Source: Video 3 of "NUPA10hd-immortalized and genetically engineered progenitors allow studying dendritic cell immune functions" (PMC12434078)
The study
The authors immortalize mouse bone marrow progenitors with either NUPA10hd (constitutive) or Hoxb8 (switched on by 4-hydroxytamoxifen), turn them into dendritic cells with GM-CSF, mature these with LPS, and compare them with ordinary bone marrow-derived dendritic cells.

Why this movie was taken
It is one of three movies (Videos 1-3) from the in vitro chemokine assay. Mature dendritic cells are embedded in a 3D collagen I gel in a chemotaxis chamber, with plain medium in one reservoir and 100 nM of the chemokine CCL19 in the other. The file has no caption; which cell type it shows (NUPA10hd, Hoxb8 or bone marrow-derived control) is unsure. Bright-field, no fluorescent marker, single view with faint tile seams. The methods place CCL19 on the right, but the orientation of this movie is not marked. The printed clock runs from 00:00 to 200:00, read as min:s, over 51 frames (about 4 min apart; methods give 2 min). Scale bar 100 µm.

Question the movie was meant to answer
How do the cells' shape and position change over time in a collagen gel with a CCL19 gradient?

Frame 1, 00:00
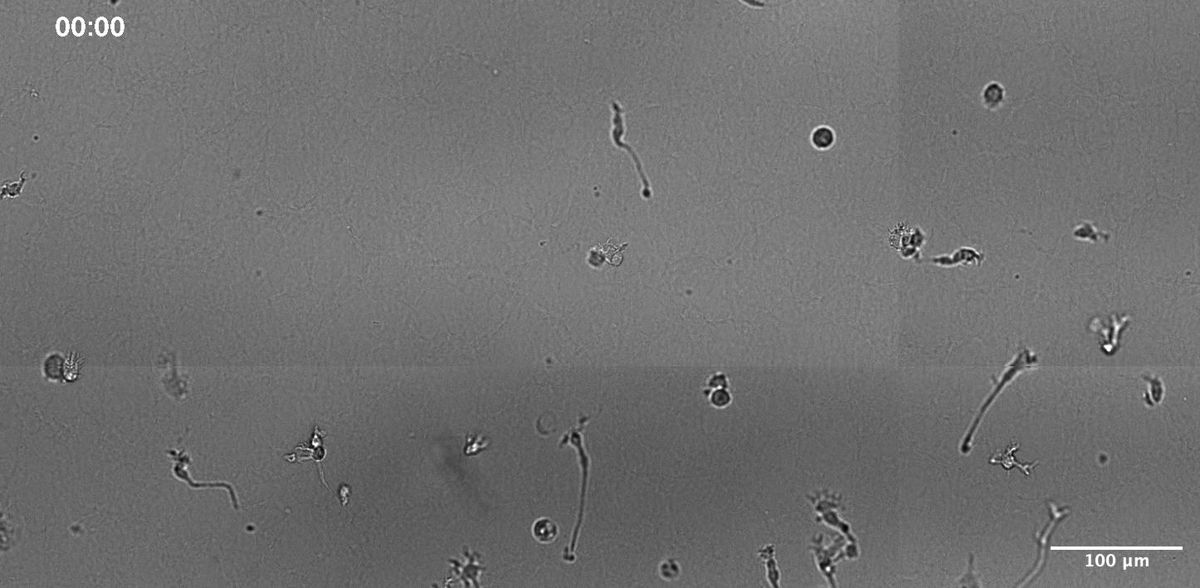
Mature dendritic cells sit in a fibrous collagen I gel, a simplified version of the interstitial tissue they cross to reach a lymph node. From other work, maturation with LPS raises CCR7, the receptor for CCL19. CCR7 signalling through Gi then biases actin-driven protrusion toward the chemokine, while myosin II squeezes the rear and pulls the nucleus through the pores. In such gels the cells need little integrin adhesion and can extend around fibres without digesting them. The assay asks whether these cells turn a CCL19 gradient into polarized shape and directed travel.

At time zero the population is already mixed. Several cells are strongly polarized: a thicker end carries short branched protrusions, and a thin process runs back up to about 100 µm, in some cells to a small dense knob. The branched end is probably the leading front and the knob a uropod lagging behind the body, though only movement can confirm this. In most of these cells the branched end faces the upper edge of the field, a possible early shared bias. Other cells are compact and branched in several directions, with no clear axis, and a few are round and smooth, either unpolarized or dying. One frame cannot show whether the gradient is established or being followed.

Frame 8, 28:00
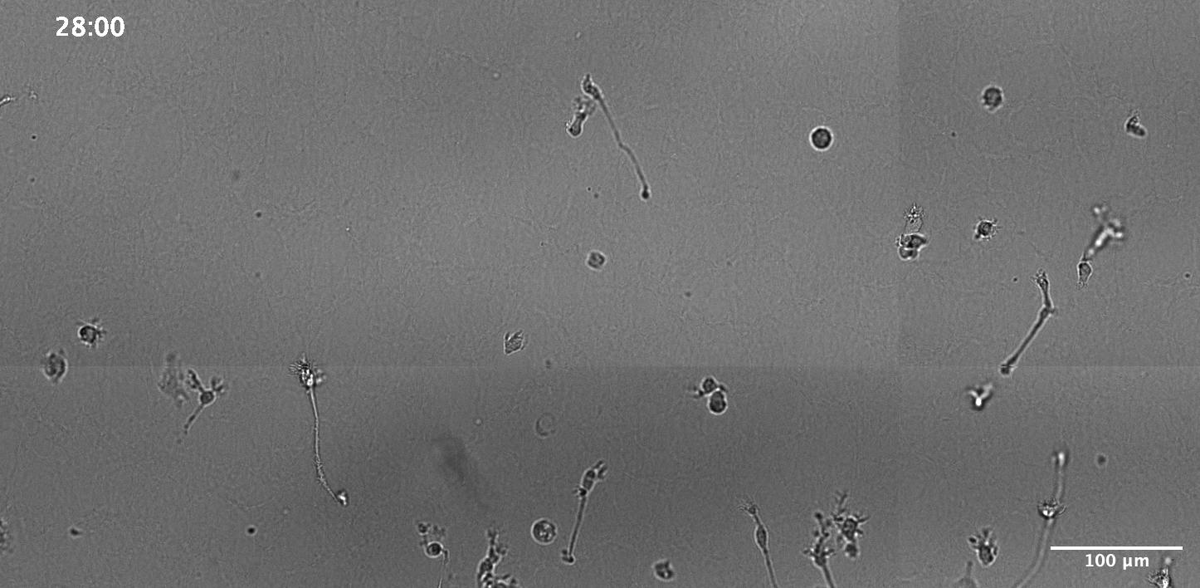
The dendritic cells are migrating with a shared bias, and most moving cells gain ground toward the upper edge of the field. This supports the earlier guess that the branched end leads and fits a CCL19 source on that side, although the orientation is unmarked and a no-gradient control would be needed to prove it.

Front and rear are only loosely coupled. One long cell on the right holds its rear knob still for about 8 min, then pulls it forward in steps, about 65 µm overall, probably as myosin II contraction overcomes anchorage in the collagen. The long cell near the top keeps its knob fixed and stretches forward, whereas another below it recoils toward its anchored rear after 24 min. At the left, a tailed cell retracts its tail within 8 min, then advances.

Elongation is not required for speed: a compact branched cell leaves a round neighbour and covers roughly 105 µm, nearly 4 µm/min. Smooth round cells stay put, so passive drift cannot explain the bias.

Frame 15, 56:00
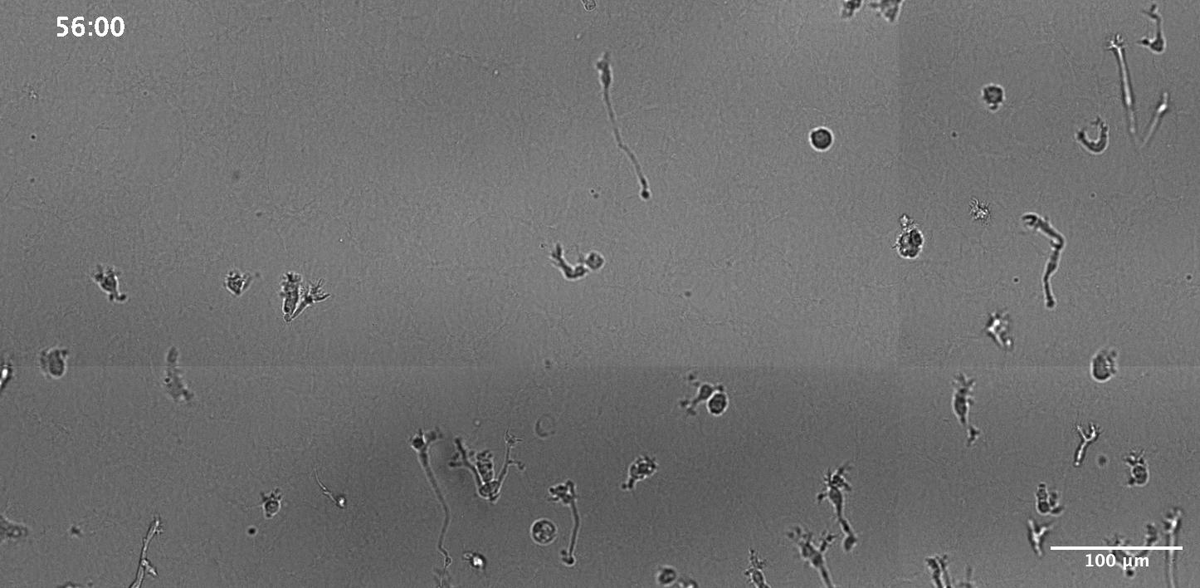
The dendritic cells keep migrating toward the upper edge, with some leaving across it and new ones entering from below, so the bias is sustained. Long shape now looks like a temporary state set by rear release.

The left long-tailed cell frees its tail within 4 min and shortens into a compact branched cell by 52 min, its front gaining about 60 µm. The bright tip stays behind, so it was probably a shed fragment or an anchoring point rather than a uropod. The right long cell snaps its rear forward about 50 µm in 4 min, then holds it nearly still while its front extends and bends, probably probing another path through the pores. Conversely, a cell low in the field stretches out as its front climbs.

Persistent anchorage costs progress: the top cell's knob never moves, and its companion overtakes it and exits. Near mid-field, a branched cell reaches a round one that has stayed put, so contact may slow some cells.

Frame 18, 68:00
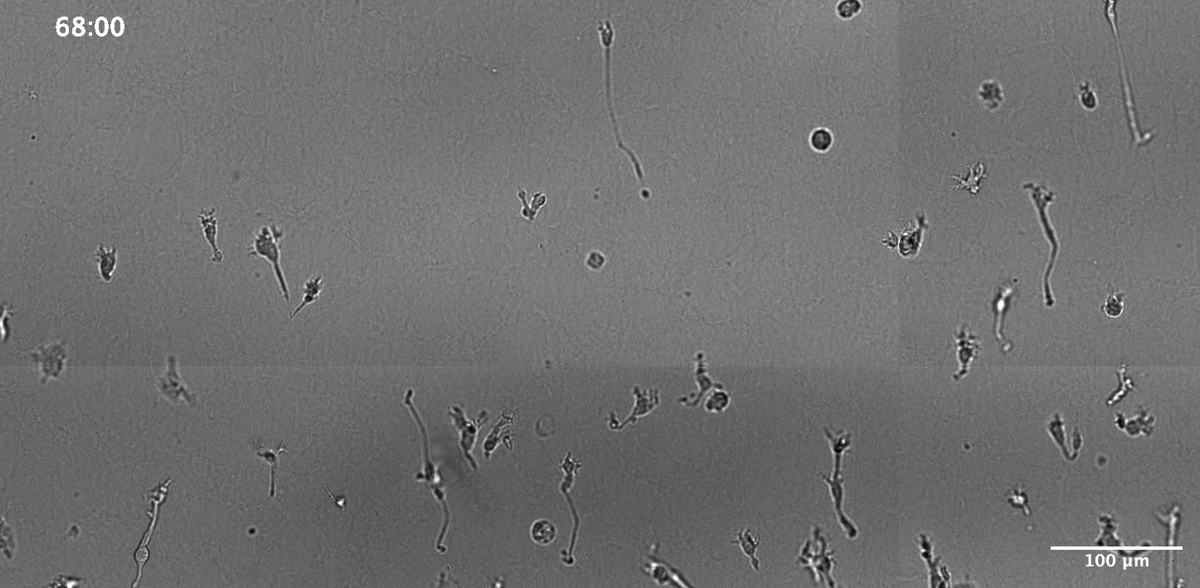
The dendritic cells continue toward the upper edge, and several show how they settle a direction and free their rears. One at the lower right spreads a broad, many-pronged front while its rear stays fixed for 8 min and thins to a tether. Within the next 4 min the rear jumps forward about 50 µm, leaving a small dot at the old anchor. This supports the earlier idea of shed fragments; myosin II tension probably broke an adhesive or snagged tip.

Two forked cells on the right choose one arm. One sends its right arm forward as the left becomes a trailing strand, then withdraws; the other folds from a crescent into a compact cell. Competing actin fronts probably probe different pores until one wins.

Contact does not always hold cells back: one mid-field cell leaves its round neighbour and travels about 55 µm, though another remains beside its own. The top cell stretches about 25 µm farther. By 68:00 its tail tip has come off the dark knob, which stays in place, so that anchor too was probably shed or separate rather than a uropod.

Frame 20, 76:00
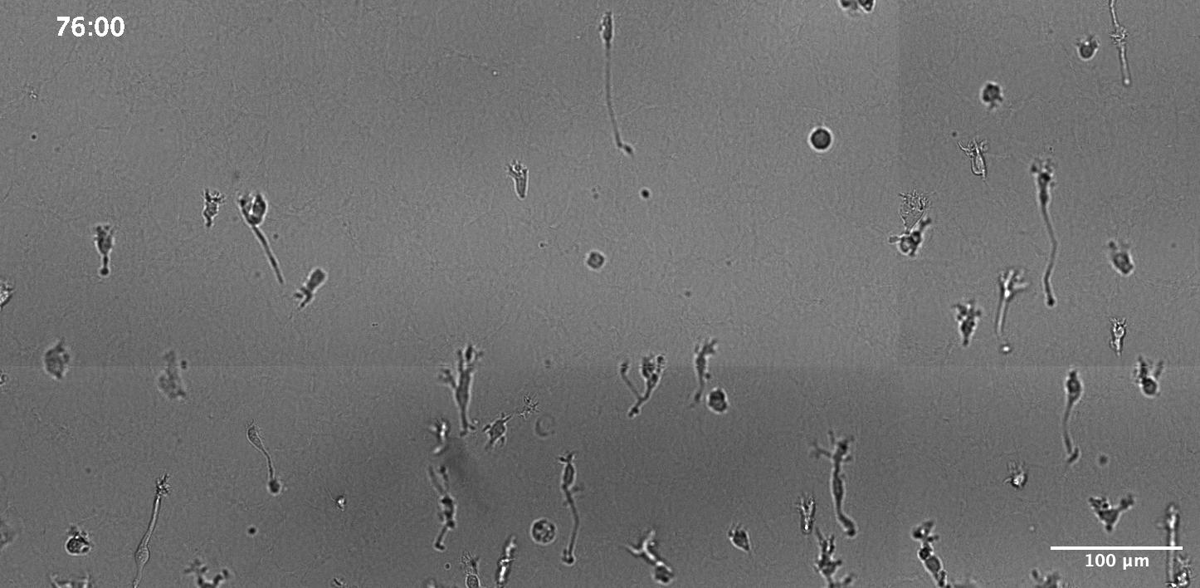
Dendritic cells still travel toward the upper edge, with rear release and branch selection setting each cell's pace. The long cell at the top right holds its rear still for 4 min, then pulls it forward about 40 µm in the next 4, consistent with myosin II tension building until an anchor gives. Its neighbour below keeps its rear fixed and extends its front.

Two V-shaped cells resolve: the mid-field cell loses its right arm and becomes compact. The lower-right cell's left arm advances about 35 µm while the other shrinks to a stub beside the anchored rear. New forks appear elsewhere, so cells probably keep testing pores and discarding losing branches. Low in the field, another long cell instead withdraws its upper process by roughly 60 µm toward a fixed rear, though a second cell crosses there.

The top cell, already free of its dark knob, draws its tail in by only about 20 µm over 8 min while the knob stays put. Losing an anchor therefore need not produce a fast recoil; friction along the bent collagen path may still hold the tail.

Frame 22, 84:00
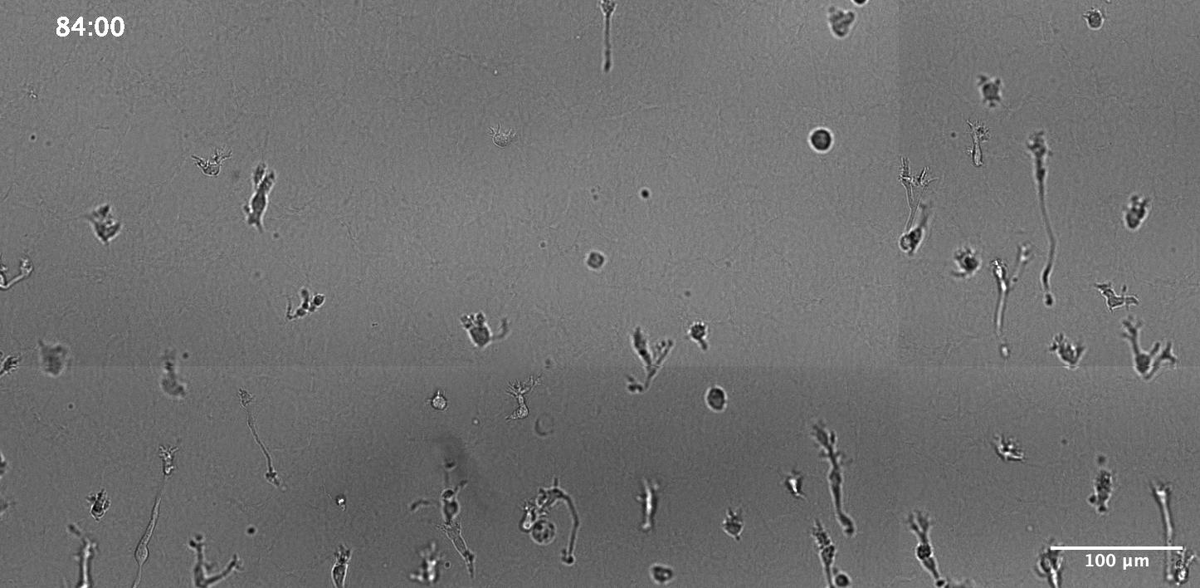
The dendritic cells keep advancing toward the upper edge, and this interval is dominated by rear release. The top cell creeps its tail forward at first, then pulls it in by about 50 µm within 4 min. The lower-right cell that had reduced one arm to a stub does the same, collapsing into a compact branched cell, while the left tailed cell shortens within the first 4 min. These rears move near 12 µm/min, several times faster than extending fronts, which fits tension (probably from myosin II) stored during anchorage and discharged when it fails.

Others are still loading: the long cell at the right and two slender cells at lower left extend by roughly 20–30 µm from fixed rears. The right forked cell keeps both arms and its anchored rear, so branch choice can outlast 8 min.

The elongated mid-field cell beside a round neighbour now leaves it behind, further weakening the idea that contact holds cells back. Lower down, another cell bends into an arch beside a round cell, gaining no ground.

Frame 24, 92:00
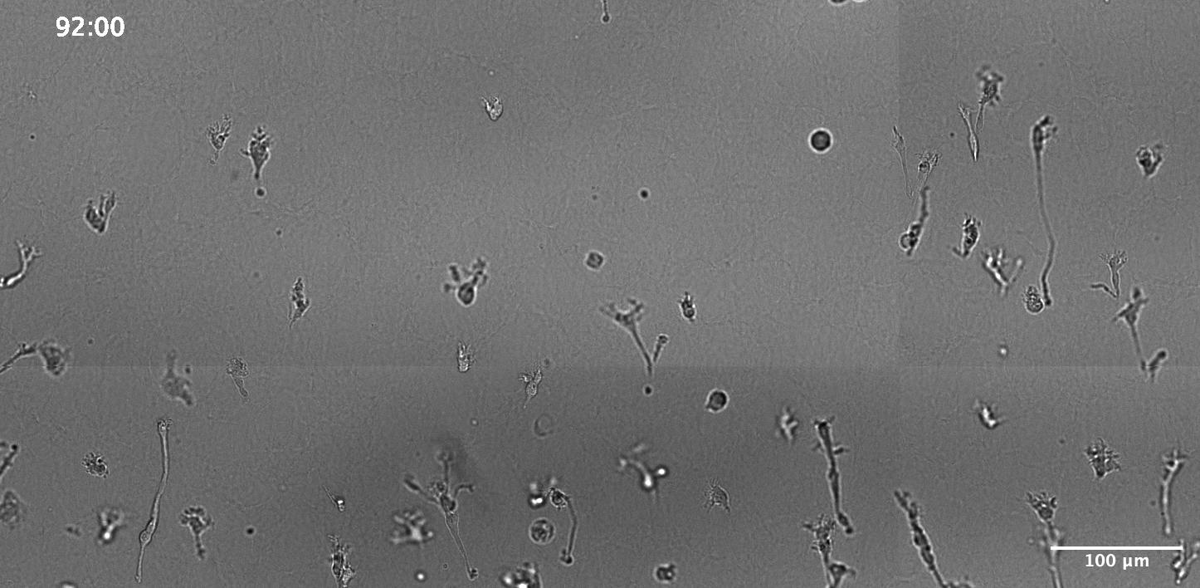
The dendritic cells keep advancing toward the upper edge, and the build-and-release cycle repeats. A slender lower-left cell that was stretching from a fixed rear now pulls it in: little shortening in the first 4 min, then nearly 60 µm in the next 4. The right forked cell also releases late, its rear jumping about 35 µm while a dot stays at the old site. Its left arm now carries the broad front, and the right arm is thin and shortening.

The V-shaped cells at mid-field and far right commit to their left arms. In the far-right cell, the body moves about 40 µm up that arm, leaving a thin tether and a stub. The nucleus probably travels with it; in other work, microtubule loss triggers RhoA-myosin retraction of losing protrusions.

A compact cell covers about 45 µm without stretching, reaching the long right cell's tail. That tail stays fixed as the front gains some 13 µm; the lower-centre long cell is nearly stalled.

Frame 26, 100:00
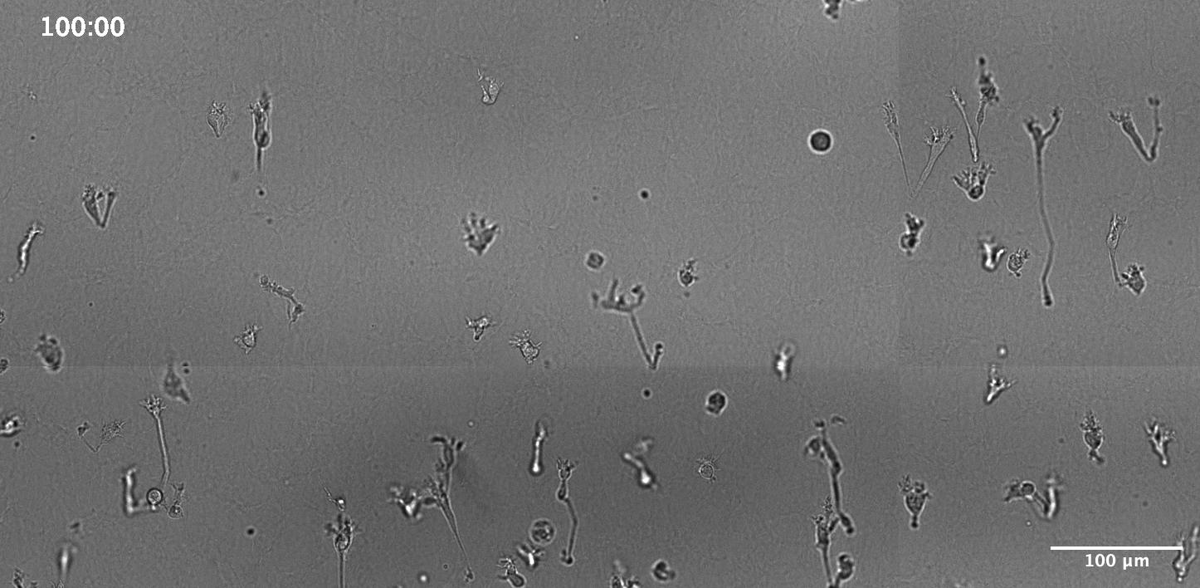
The dendritic cells keep climbing toward the upper edge, and the far-right cell completes the sequence seen earlier. With its body already up the winning arm, it holds its rear for another 4 min. The losing stub is gone by 96:00, while the thin tether thickens and beads. Only then does the rear come in, by about 60 µm in the next 4 min. This fits the idea that branch choice precedes rear release, probably by myosin II contraction; the thickening suggests that the stub's contents drained into the tether. The long lower-left cell also shortens late, its rear moving about 14 µm and then over 40 µm as its length falls by about a third, whereas two long cells low on the right compact within the first 4 min, so cells run this cycle out of step.

Release resets the search: a compact cell above them opens into a V, its two arms growing about 40 µm while its base stays put. The long right cell also forks, with little net gain. The compact cell that touched its tail moves on by about 30 µm, more evidence that contact need not arrest cells.

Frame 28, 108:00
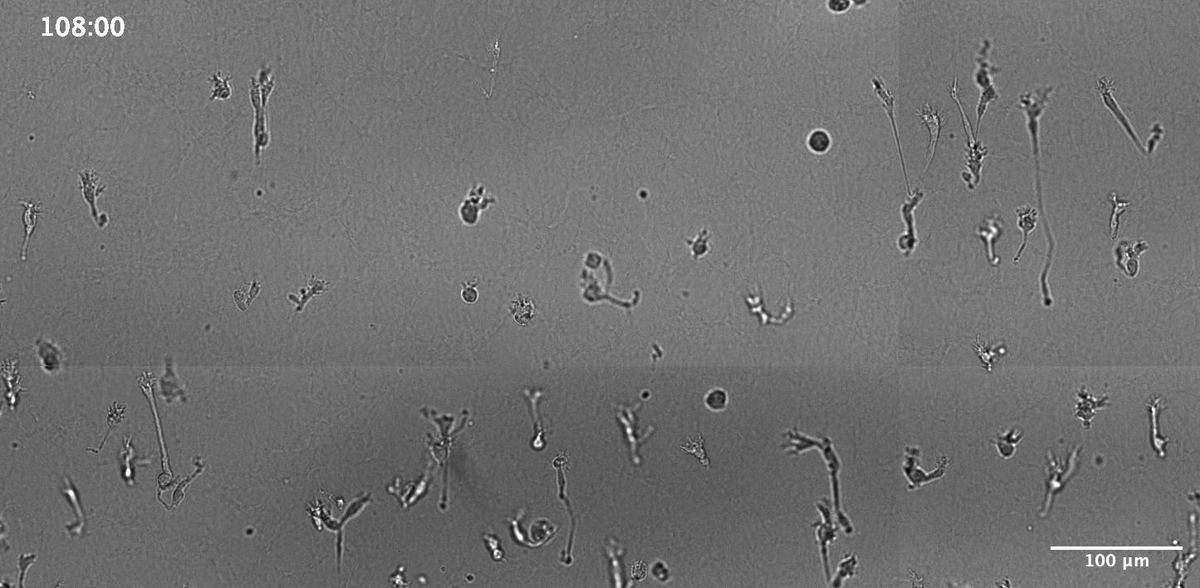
The dendritic cells keep climbing toward the upper edge, and one mid-field cell gives the clearest view yet of a rear breaking free. It starts with a broad forked front and a long tail ending in a hooked tip. Within 4 min the tail recoils by roughly 35 µm, leaving the tip behind, where it still sits 4 min later. Tension, probably from myosin II, seems to have overcome the membrane before the anchor gave way. The cell then curls two arms around a round neighbour while its remaining tail swings sideways, so release does not guarantee a clear path.

At the far right, the new V-shaped cell favours its left arm, which gains about 25 µm as the right shrinks to a stub on a fixed base. The long right cell drops its fork, then spreads a new front, reaching about 160 µm with its rear unmoved. A lower-centre cell jumps its rear about 20 µm, then holds it, while its front advances steadily at roughly 3 µm/min.

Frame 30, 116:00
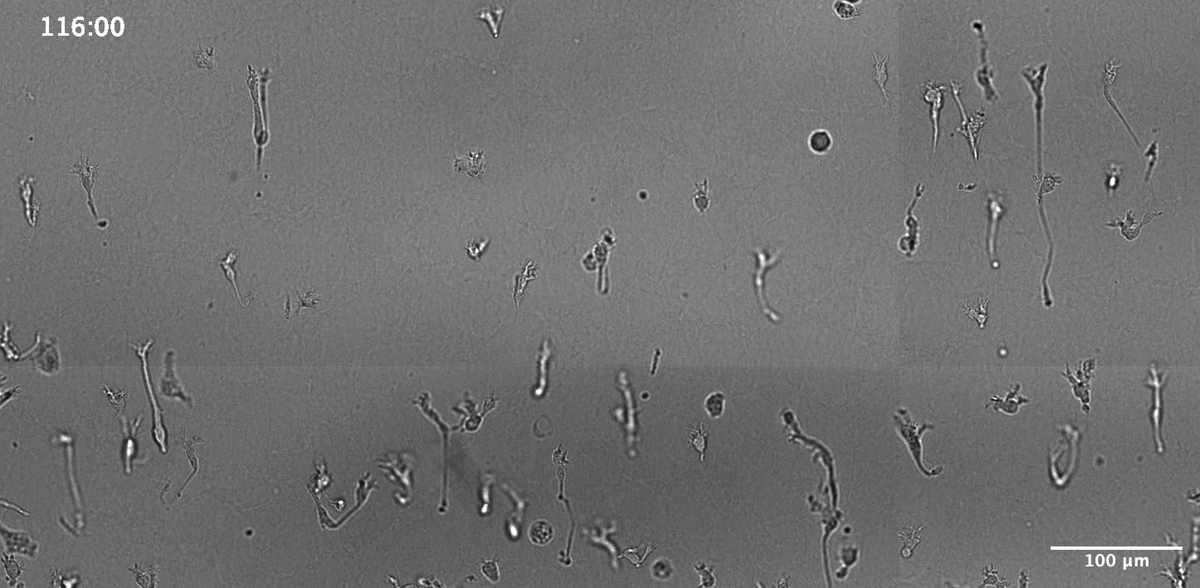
The dendritic cells keep climbing toward the upper edge, but rear release and branch choice come apart here. The Y-shaped cell low in the left-centre withdraws its roughly 35 µm stem in two steps over 8 min, about 20 µm and then the rest, yet keeps both arms. The V-shaped cell at lower right draws in its tail by about 25 µm within 4 min and becomes a U with two arms still competing. This weakens the earlier idea that branch choice precedes release: rear contraction, probably by myosin II, can apparently fire before one front wins.

Two crescent cells, one at mid-field and one at lower right, resolve by turning the losing arm into the rear. The left arm advances about 30 µm while the right is drawn out as a tail, so a front can become a rear without retracting first.

The cell curled around a round neighbour pulls in its sideways tail within 4 min, then carries its front past it with its rear still below, so the obstruction no longer holds the front. The long right cell stretches to nearly 180 µm, its rear still fixed.

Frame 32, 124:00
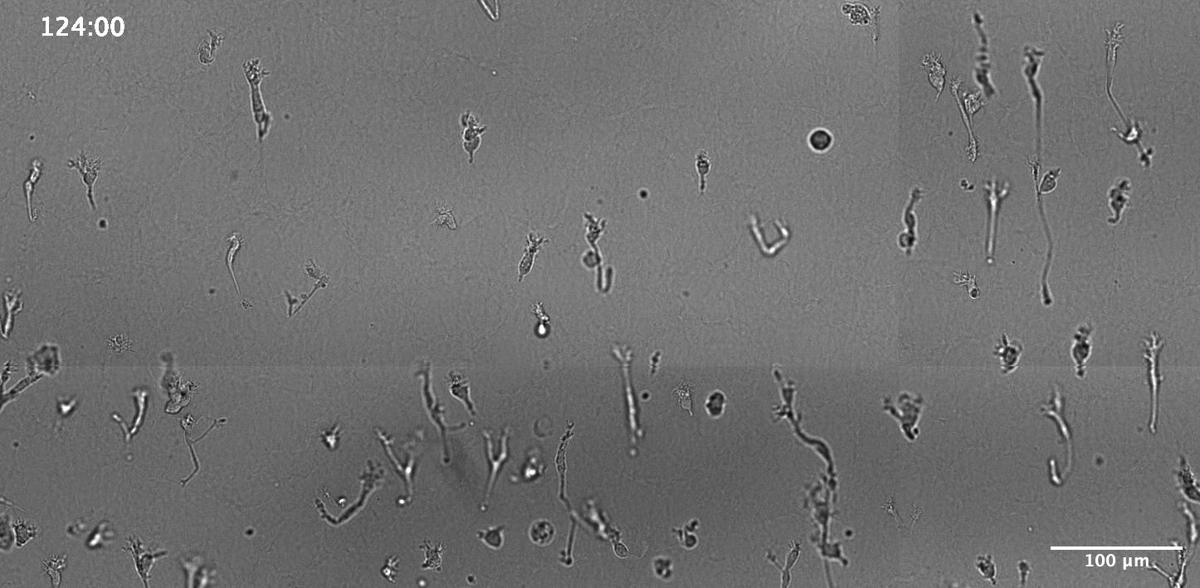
The dendritic cells keep climbing toward the upper edge, and branch choice and rear release again run as separate processes. The U-shaped cell at lower right settles on its right arm: that front gains about 30 µm, the link behind it thins, and the losing arm shrinks to a stub while the base stays fixed. A forked mid-field cell does the reverse, drawing its base up by nearly 50 µm in two similar steps while keeping both arms.

Release timing also varies. The hooked cell at lower right recoils its tail within 4 min with little front gain, whereas the long cell low at the left collapses mainly in the second 4 min, its rear moving about 55 µm. At upper left, a tail withdraws and leaves its dot behind, another probable shed tip.

Two compact cells at the right gain roughly 30–35 µm at a steady pace, probably because weaker anchorage lets their rears follow continuously. The longest cell adds only about 12 µm, its rear still held.

